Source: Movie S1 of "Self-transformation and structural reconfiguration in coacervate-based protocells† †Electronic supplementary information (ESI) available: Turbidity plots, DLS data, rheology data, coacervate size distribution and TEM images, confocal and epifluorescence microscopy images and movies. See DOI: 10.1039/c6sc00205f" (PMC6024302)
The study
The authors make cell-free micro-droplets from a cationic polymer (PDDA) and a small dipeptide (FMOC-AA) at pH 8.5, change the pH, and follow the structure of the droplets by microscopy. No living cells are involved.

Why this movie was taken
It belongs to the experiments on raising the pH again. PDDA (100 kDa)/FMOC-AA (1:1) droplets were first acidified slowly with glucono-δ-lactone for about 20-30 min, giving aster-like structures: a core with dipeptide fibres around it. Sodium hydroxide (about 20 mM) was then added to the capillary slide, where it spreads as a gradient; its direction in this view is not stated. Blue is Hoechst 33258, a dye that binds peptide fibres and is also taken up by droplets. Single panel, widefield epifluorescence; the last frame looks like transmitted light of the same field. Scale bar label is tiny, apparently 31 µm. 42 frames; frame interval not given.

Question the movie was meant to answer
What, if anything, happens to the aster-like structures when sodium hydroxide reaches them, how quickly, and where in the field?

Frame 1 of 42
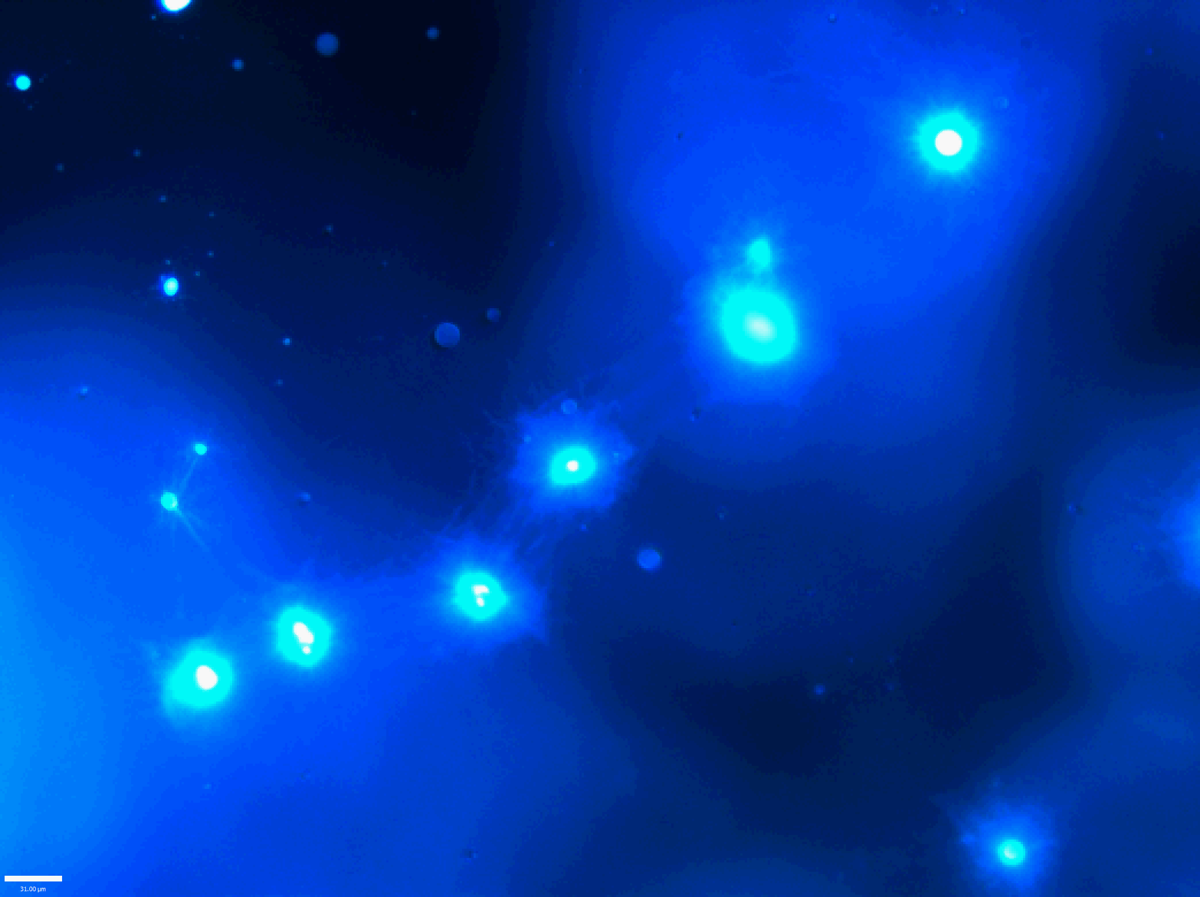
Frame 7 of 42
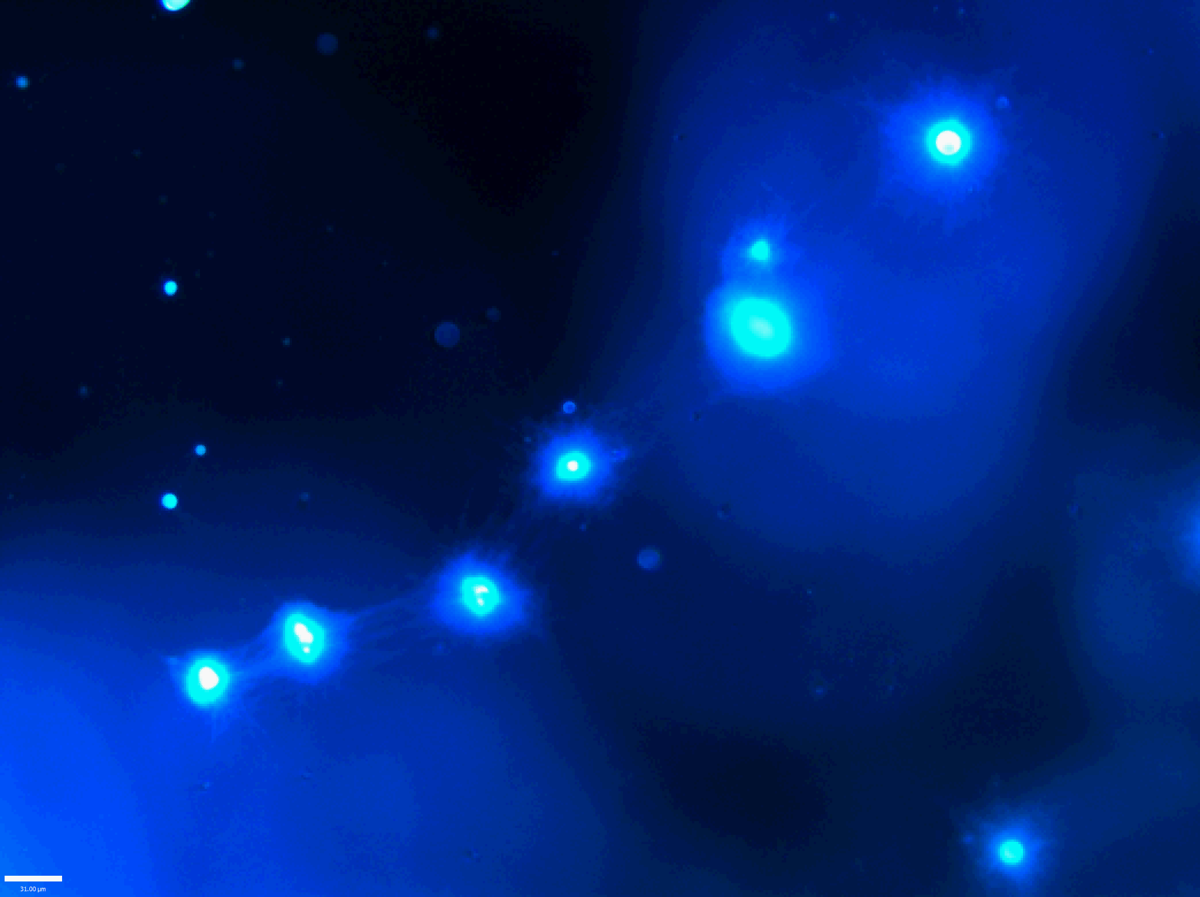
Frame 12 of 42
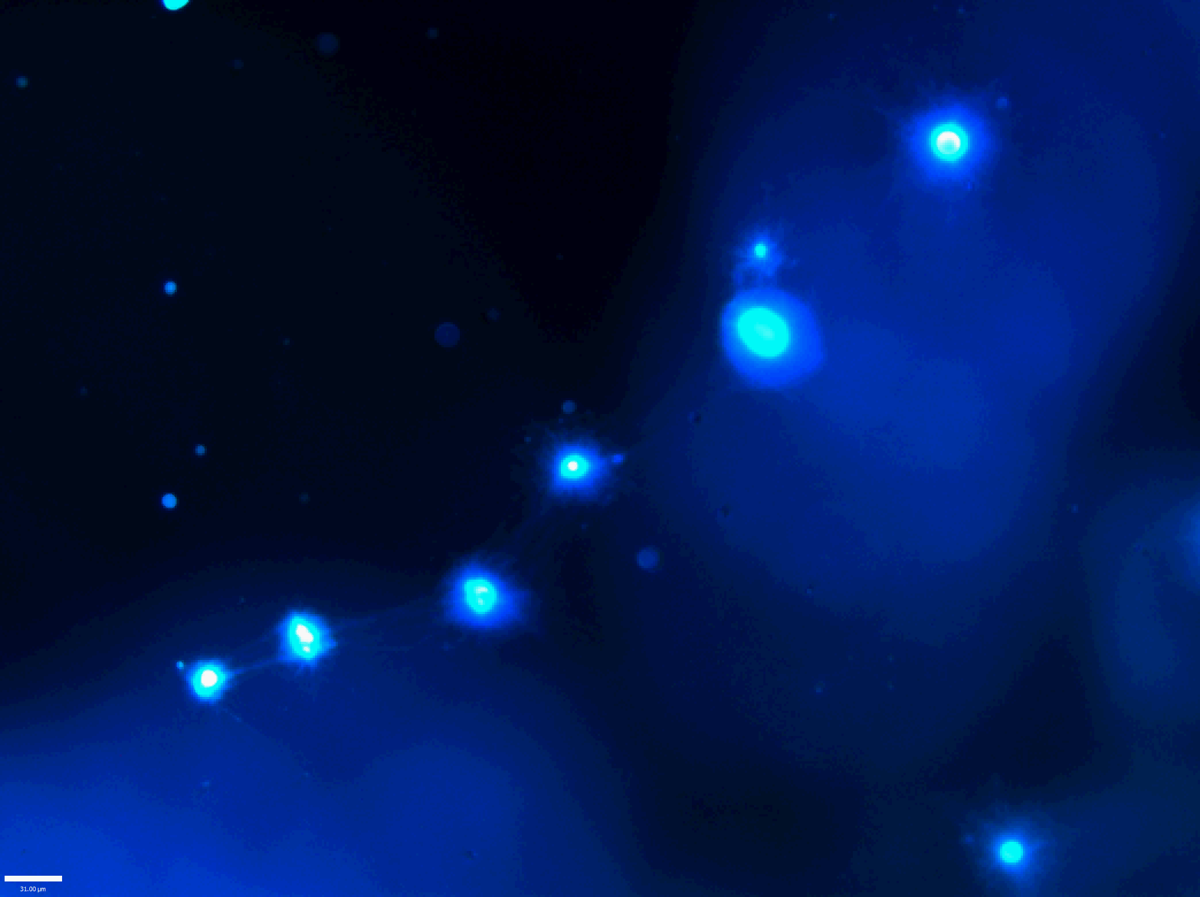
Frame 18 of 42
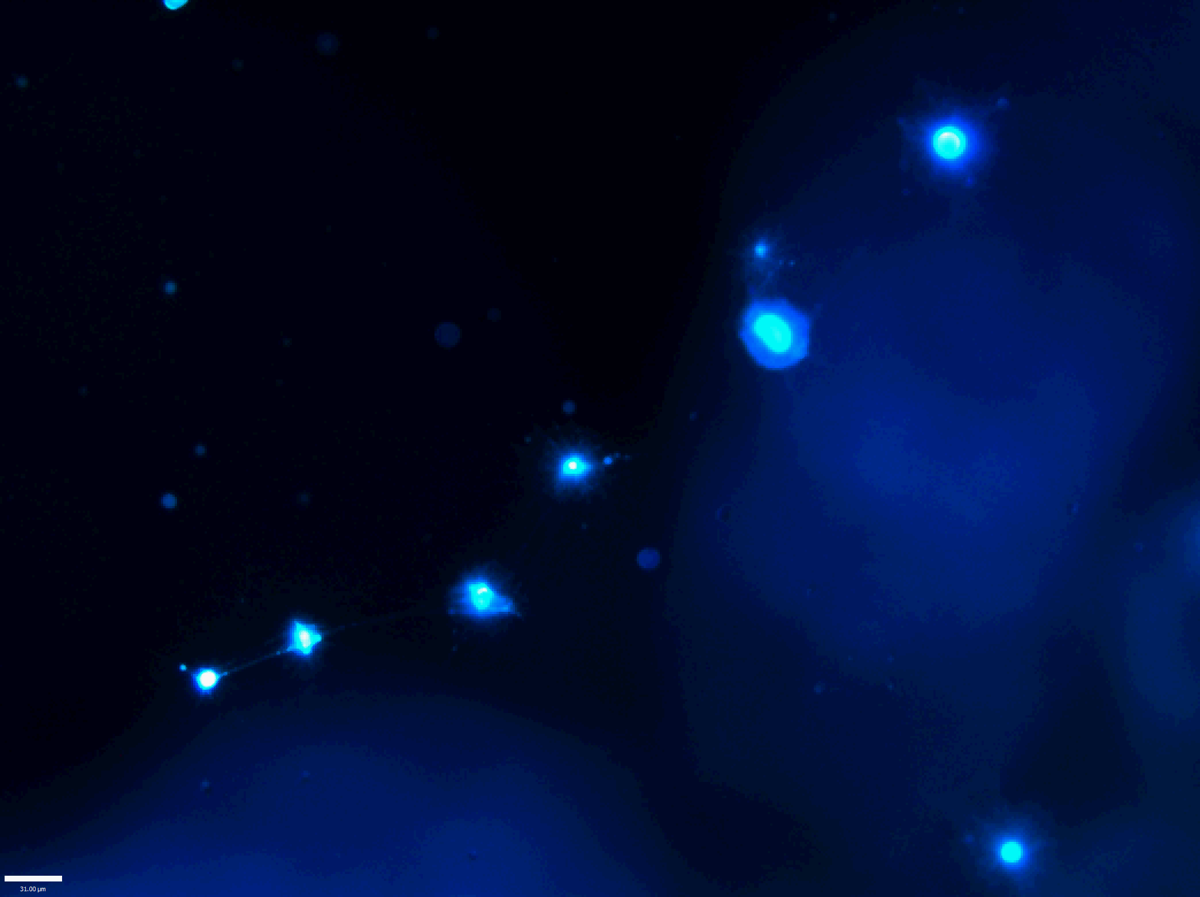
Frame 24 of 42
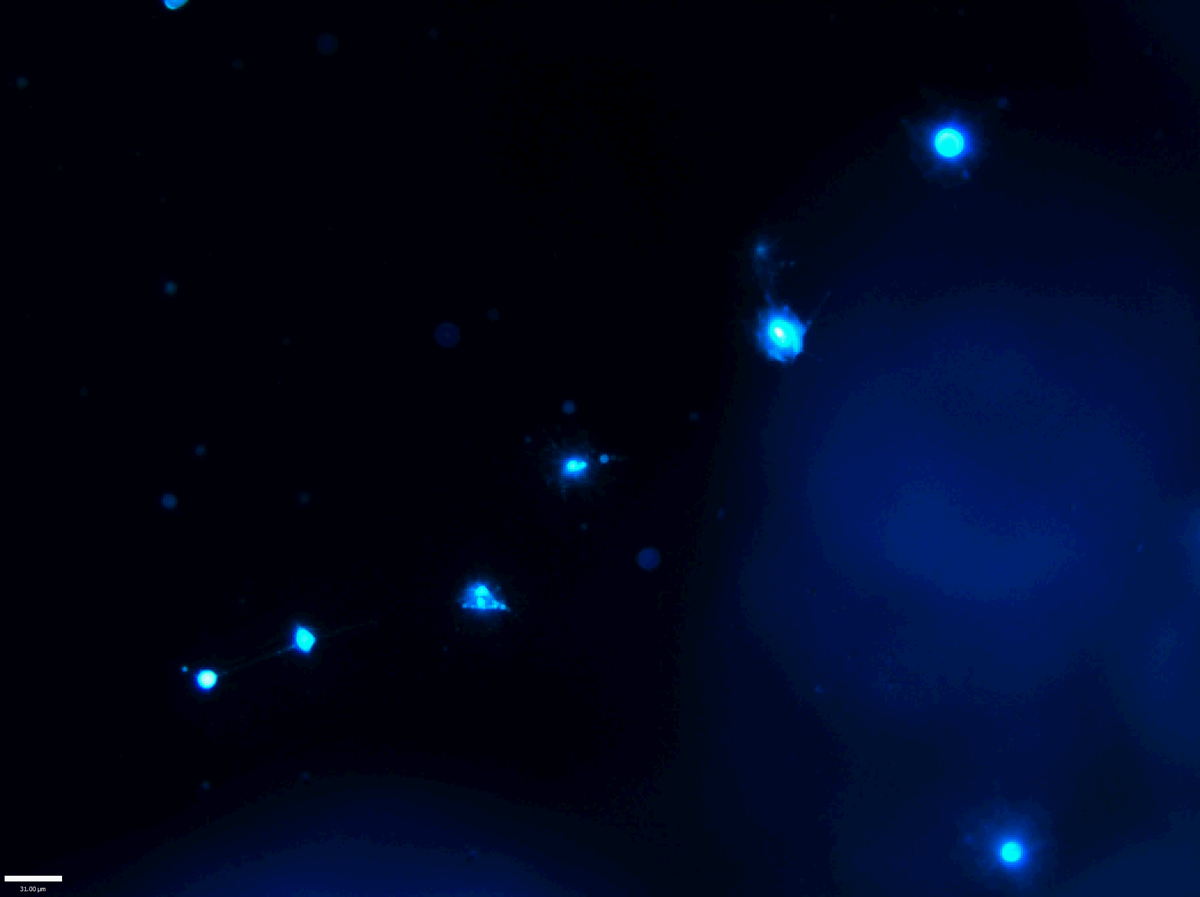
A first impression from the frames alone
Asters lose fibres in a staggered order and most end as compact, round bodies. Seen: the thin left-hand strands are nearly gone by about frame 7. The chain fringes shrink by frames 12-20, the upper-right fringe by frames 24-36, and the lower-right aster still has a fringe at frame 41. Frame 42 shows mostly smooth, round bodies. Known: FMOC-dipeptides become charged and more soluble at higher pH, and deprotonated FMOC-AA can pair with PDDA as a coacervate. Inference: a spreading hydroxide gradient reverses the aster state. The round bodies may be re-formed liquid, or liquid cores that the fringe had hidden. Aster size and bundle thickness could also set the order.

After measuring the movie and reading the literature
Alkali strips fibre-fringed droplets, one after another
After alkali is added, star-shaped peptide structures lose their fibres, the leftmost first and the lower-right one last, and leave round droplets or groups of small beads, as the authors had already reported.

The structures are polymer-dipeptide droplets that grew a fringe of dipeptide fibres when acidified. The first reader saw the fringes disappear in a staggered order after hydroxide was added, leaving mostly round bodies.

What cannot be tested comes first. The movie has no pH signal, no control without hydroxide and no stated frame interval, so the chemical cause rests on the authors' experiment.

Fringe loss itself is real. The whole image dims about 25-fold, and one bare droplet dims twelve-fold after frame 10. Even a fade that strong leaves about three times more area than is seen at frame 41 in five of seven asters. The upper-right aster passes this test only narrowly, and for the lower-right aster late dimming is a sufficient account. Shape changes do not depend on brightness: thin strands vanish by about frame 7-8, and one chain aster breaks into beads. Drift is negligible.

The order is partly robust. Of seven asters, the leftmost chain aster is first and the lower-right one last to reach a quarter of its area in eight of eight settings, and the upper-right aster follows the chain in seven of eight. The order in between varies. Half-area times do not put the lower-right aster last, and scaling thresholds to core brightness removes the overall trend with position. Size predicts the order nearly as well as position, and the asters lie mostly on one diagonal, so the two are poorly separated.

The end state is mixed: one main round body in four of seven asters, beads in two and a teardrop in one.

A spreading hydroxide gradient remains the best account, at about 80%. In the other movie five of five regions clear from upper left to lower right, and the arrow in Fig. 5a, drawn for that movie, points the same way. Whether the droplets are new or uncovered cores is open: widths roughly agree in two of seven asters and disagree in four.

The paper already reports return to droplets, dependence on the hydroxide gradient, and single or multiple products. Methods give top-to-bottom diffusion, with reversal as the gradient approaches. The Fig. 5a aster is in the other file, so this file is most likely Movie S2, cited for division. Only the per-aster timing and the tally of end states are added. The finding is broadly correct and ordinary.

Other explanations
1. Bleaching or dye loss alone: about 5%. For: strong, uneven dimming, up to twelve-fold in a bare droplet; it can explain lower right late on and nearly explains upper right. Against: 5 of 7 asters shrink about three-fold more than the harsh forecast, strands vanish and c3 splits into beads.
2. Size or fringe thickness sets the order: about 15% as main cause. For: rho with size is 0.69-0.79 for quarter-area at fixed thresholds, not far below position (0.73-0.98). Against: lower right is mid-sized yet last. Seven asters, mostly on one diagonal, cannot separate the two well.
3. Round bodies are uncovered cores, not newly re-formed droplets: about 30% as the general account; compatible with the main explanation. For: early saturated core and final width are 14.1 and 13.3 um in upper right, 11.8 and 9.3 um in c1 (2 of 7 asters roughly agree). Against: c3 7.4 to 2.7, c4 5.8 to 3.6, oval 7.1 to 9.3, lower right 1.8 to 7.5 um; c2 could not be measured at the end. Saturation makes all of these weak.
4. Focus change: about 1%; small droplets stay in place and sharp.

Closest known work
PMC6024302 (opened): the same experiment and most likely this very movie; reports gradient-dependent return to droplets and both end states. Left as new: only per-aster timing and the count of end states in one field.
PMC11897134 (opened): short-peptide coacervates, reversible with pH; single-peptide droplets turn into fibres, described as irreversible. No asters, no hydroxide front.
PMC7187140 (abstract only): reversible pH-driven coacervates in lipid vesicles; raising pH dissolves them, no fibres.

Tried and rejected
Core-scaled thresholds as a fade-proof order measure: the trend with position disappears over ten objects; saturated early cores and fading small bodies make this a poor measure, but it means a smooth front order is not proven. Half-area times: lower right not last. Haze clearing as a stand-in for the front: rho 0.78 over nine objects, 0.52 (p 0.23) among the middle seven. Whole-image correlation gave an 8 px shift between frames 10 and 20, caused by retreating haze; droplets do not move. The 15% radius failed on the oval aster, whose core is off centre. Literature searches found no second report of this system.

